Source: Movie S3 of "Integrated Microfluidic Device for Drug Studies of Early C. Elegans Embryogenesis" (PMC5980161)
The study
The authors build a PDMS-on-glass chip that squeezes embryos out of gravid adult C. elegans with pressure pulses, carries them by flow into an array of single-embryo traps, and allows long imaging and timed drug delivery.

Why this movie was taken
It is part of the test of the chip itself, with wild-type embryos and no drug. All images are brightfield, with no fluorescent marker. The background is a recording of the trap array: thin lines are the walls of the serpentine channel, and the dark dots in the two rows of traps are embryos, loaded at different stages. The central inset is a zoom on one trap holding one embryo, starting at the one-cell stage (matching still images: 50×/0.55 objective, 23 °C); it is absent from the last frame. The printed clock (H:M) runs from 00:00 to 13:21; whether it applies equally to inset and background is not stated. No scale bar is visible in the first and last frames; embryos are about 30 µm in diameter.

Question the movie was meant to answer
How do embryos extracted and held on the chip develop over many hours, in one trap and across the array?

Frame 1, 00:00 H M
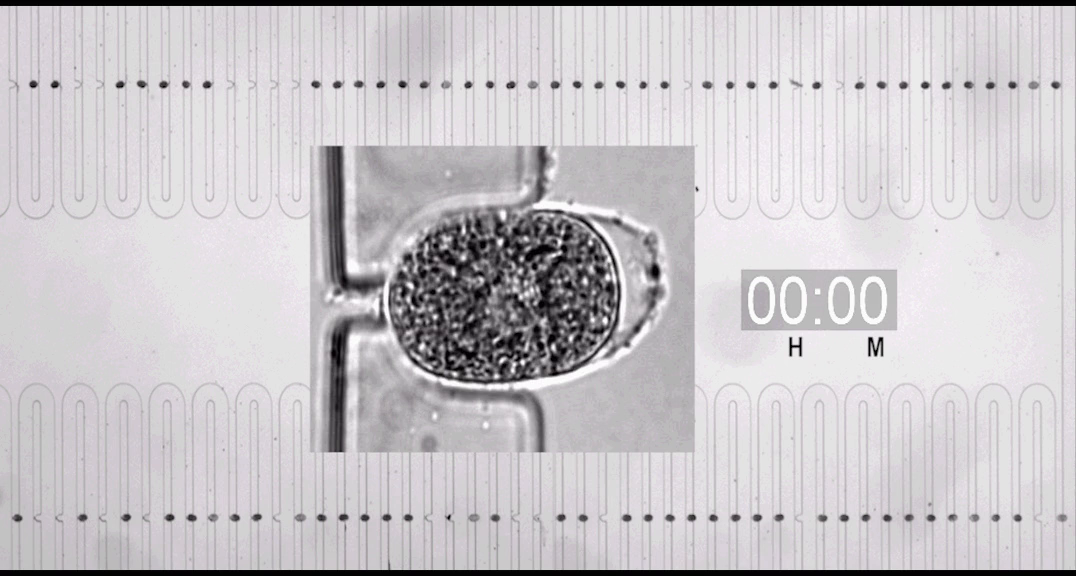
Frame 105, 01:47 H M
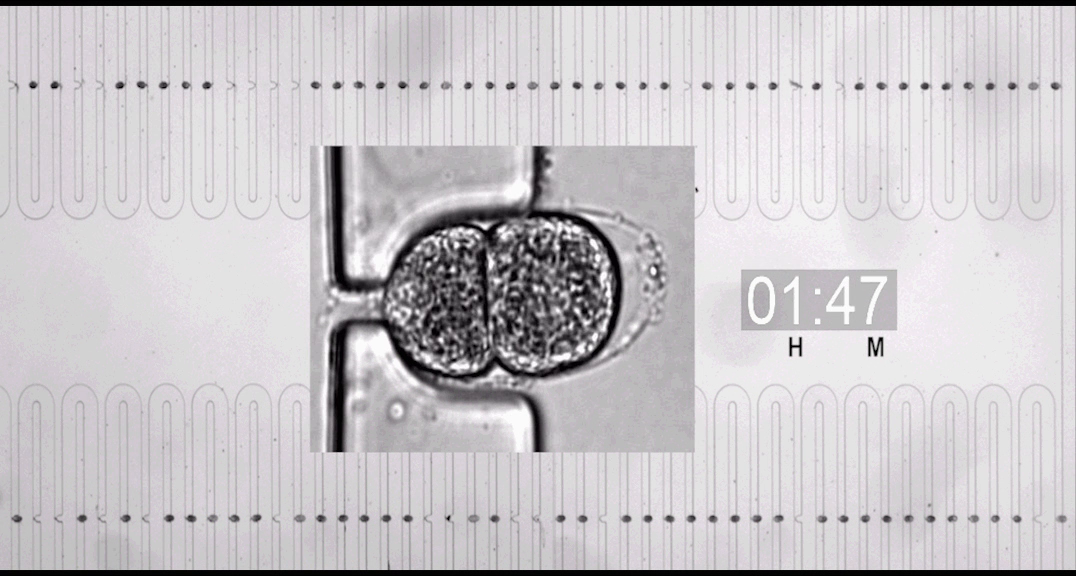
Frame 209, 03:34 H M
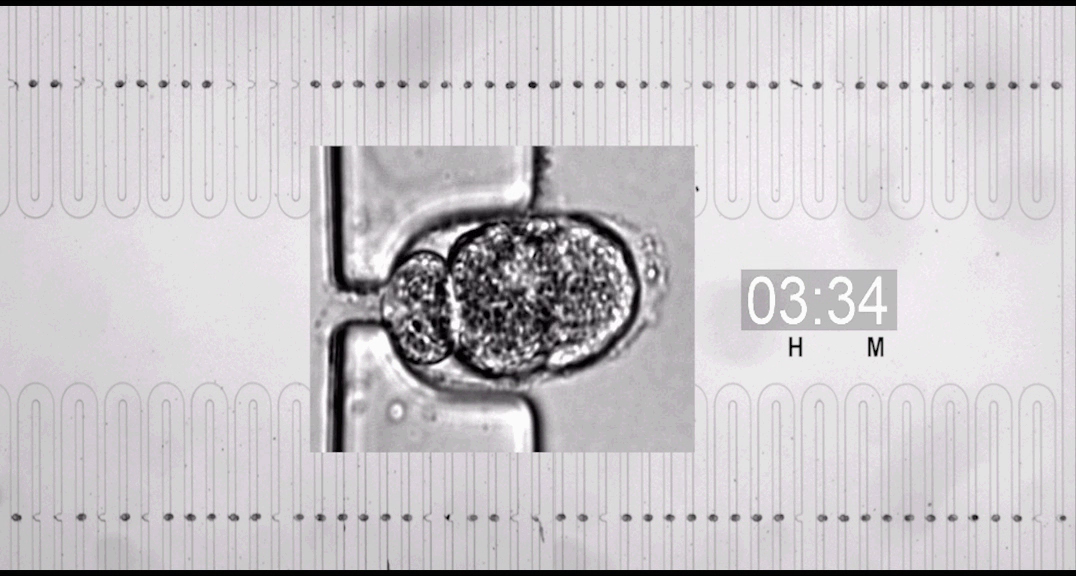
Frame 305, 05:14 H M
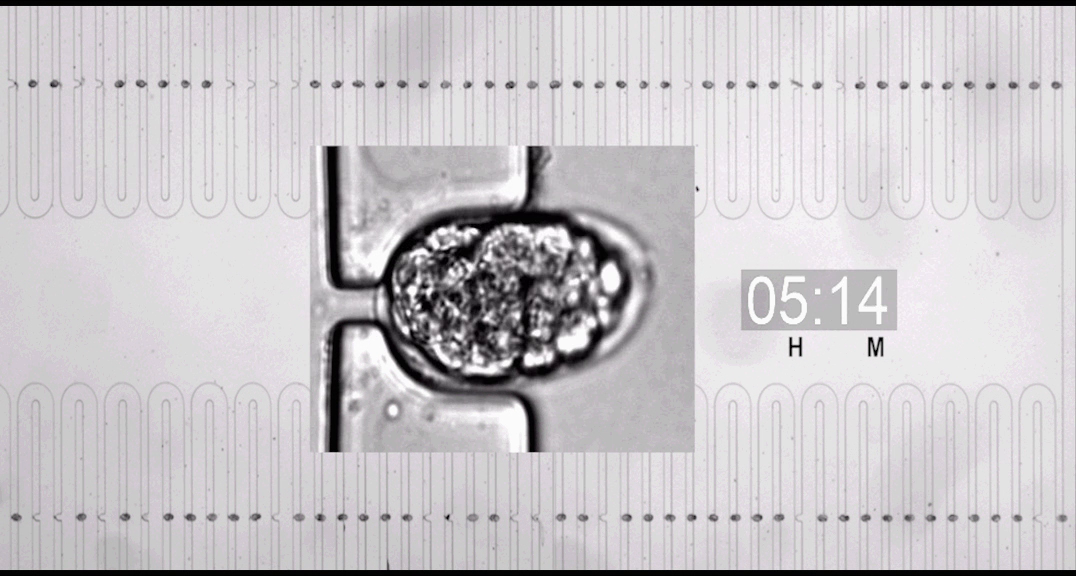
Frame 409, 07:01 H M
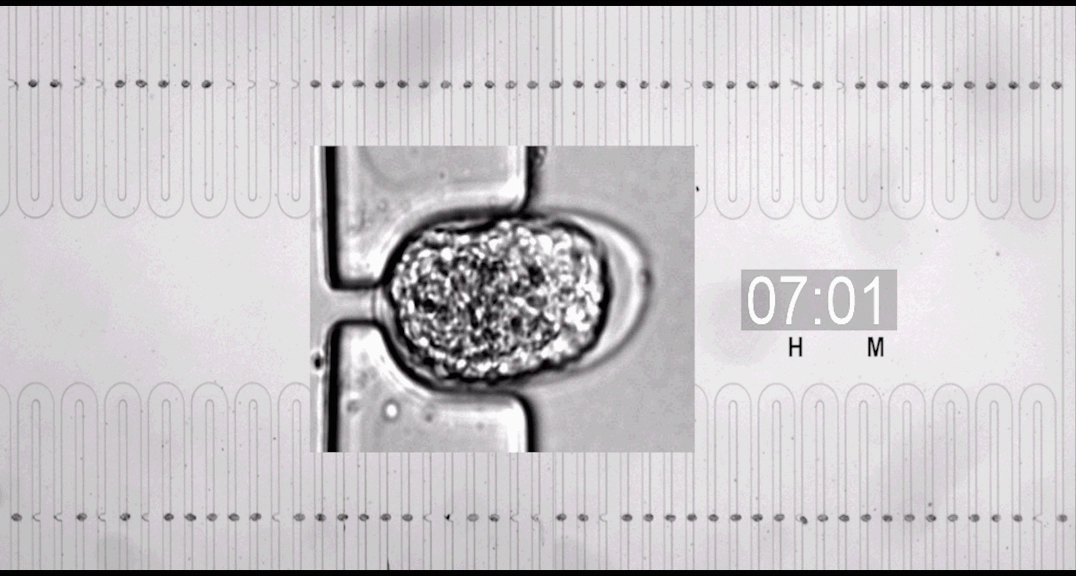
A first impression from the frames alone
Eight eggs shrink together and re-swell together while their neighbours keep their volume. Seen in frames, from the earlier notes: eight eggs, pale from the start, shrink and darken between 02:04 and 02:12 and recover between 04:24 and 04:32. Seven of the eight are among the ten never lost. Established: embryos with a defective permeability barrier shrink in hypertonic buffer. Inference: an unreported step in medium concentration acted as an array-wide test of barrier integrity and predicted, hours ahead, which eggs would not hatch.

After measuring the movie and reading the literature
Eight inert eggs briefly shrink and darken together
In a chip holding 76 worm eggs, 8 of 8 pale eggs that showed no sign of development darkened and contracted for about 2 h 16 min and then recovered while 0 of 68 others did, most likely because the liquid briefly changed and these eggs, probably unfertilized or already dead, had no working barrier.

What cannot be tested comes first. No log names the liquid, no dye reports leakage, the images are too coarse to show a shell, and the event occurs once in one array; none of four other movies can test it.

Worm eggs become sealed after fertilization, and eggs lacking the inner barrier change volume with the medium. The movie probably shows this by accident. Of 76 segmented eggs, 8 of 8 palest ones darken at frame 129 and recover at 265; 0 of 68 others do. Their half-maximum area falls to 0.57-0.75 and then rises 1.5-2.0 fold, against 0.97-1.10 and 0.92-1.12. "Shrink" is firm for only some: at a fixed threshold 4 of 8 pass at onset and 7 of 8 re-expand at offset. T532 and B974 mainly turn opaque.

Two of three debris pieces darken and recover at the same images; the third does not. Debris cannot develop, so the cause lies outside the eggs. The image also shifts by 0.4-0.75 px at onset but not at offset. Simulated shift or blur does not darken the eggs, so this is not the cause, but it fits handling or a flow change. I favour a more concentrated medium, because four eggs shrink with nearly conserved integrated darkness. Other chemistry or pressure remains possible.

The first reader's interpretation goes too far. The eight show almost no developmental brightening, and little movement, though the movement ranges overlap in the last window. They were separable by paleness in the first images. Seven of eight are never lost, against 3 of 68 others, and those three did not respond. The step therefore marks eggs already inert; it adds no shown prediction of hatching. The eighth vanishes while still static and was probably dislodged.

The likely identity is ordinary. Assay 3 of Table S2 lists 33+37 embryos plus six unfertilized eggs, 76 in all, with 66 hatched; the movie has 76 eggs and 66 disappearances. That they are the same experiment is inference, and six does not equal eight, so at least two would be dead embryos.

Neither the text, Figures 1-4, tables nor supplement text mention a medium step. The nearest paper, PMC1635065, shows shrinkage in mutant eggs under known salt; what remains new is an unreported on/off instance in a wild-type array. A controlled salt step with FM4-64 and high magnification on pale eggs would decide cause and egg type.

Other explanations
1. Focus, lighting, shift or splice artefact: <3%. For: a 0.4-0.75 px image shift at onset. Against: none at offset; simulated shift or blur does not darken pale eggs; 0/68 neighbours step.
2. Other chemistry (pH, ionic strength, serum, protein condensation): ~15-20%. For: two eggs mainly turn opaque; dead debris darkens. Against: four eggs shrink with near-conserved integrated darkness and quick recovery.
3. Flow or pressure change on soft eggs: ~10-15%. For: flow-driven traps, image shift at onset, one debris piece unresponsive. Against: a rod and a strand outside egg shape darken at both steps; opacity doubles in T532 with little outline change.
4. Evaporation in stopped flow: ~10%, a subtype of the osmotic account. For: slow deepening after onset. Against: abrupt onset within one image.
5. Living, developing embryos with a leaky barrier: <10%. No development seen in any of the eight.

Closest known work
Nearest: PMC1635065 (opened, keyword passages): gna-2 eggs swell in water, shrink in 300 mM KCl and take up FM4-64. Same: volume follows the medium when the barrier fails. Left as new: an unlogged on/off event in a wild-type array, with 8/8 inert eggs and 0/68 others responding and both steps visible.
PMC5603424 (opened, keyword passages): eggshell review; pod-1 eggs swell in hypotonic and shrink in hypertonic buffer. Same principle, mutants.
PMC8433184 (opened, keyword passages): same laboratory; osmotic compounds on embryos in a chip, dead embryos called by mobility; no reversible-shrinkage test in the passages read.
PMC3173474 (opened, keyword passages): dye-uptake permeability and osmotic support medium; no array test in the passages read.
PMC9943735 (not opened): embryo-trapping chip.

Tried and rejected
Blur, sharpening and sub-pixel shift were simulated on the pale eggs and do not give the pattern. Dye colour was checked on five eggs. A shell halo around shrunken cores was rejected because empty traps give a similar shadow. 'Predicts non-hatching hours ahead' was rejected: paleness at the start gives the same 7/8 and 3/68, and the never-lost dark eggs T510, B321 and B1017 did not respond; at least B1017 still changed texture. B473, pale and static, vanishes between frames 713 and 721 and was more likely dislodged than hatched (inference). My earlier statement that image position shows no step was wrong: it shifts at onset, not at offset.

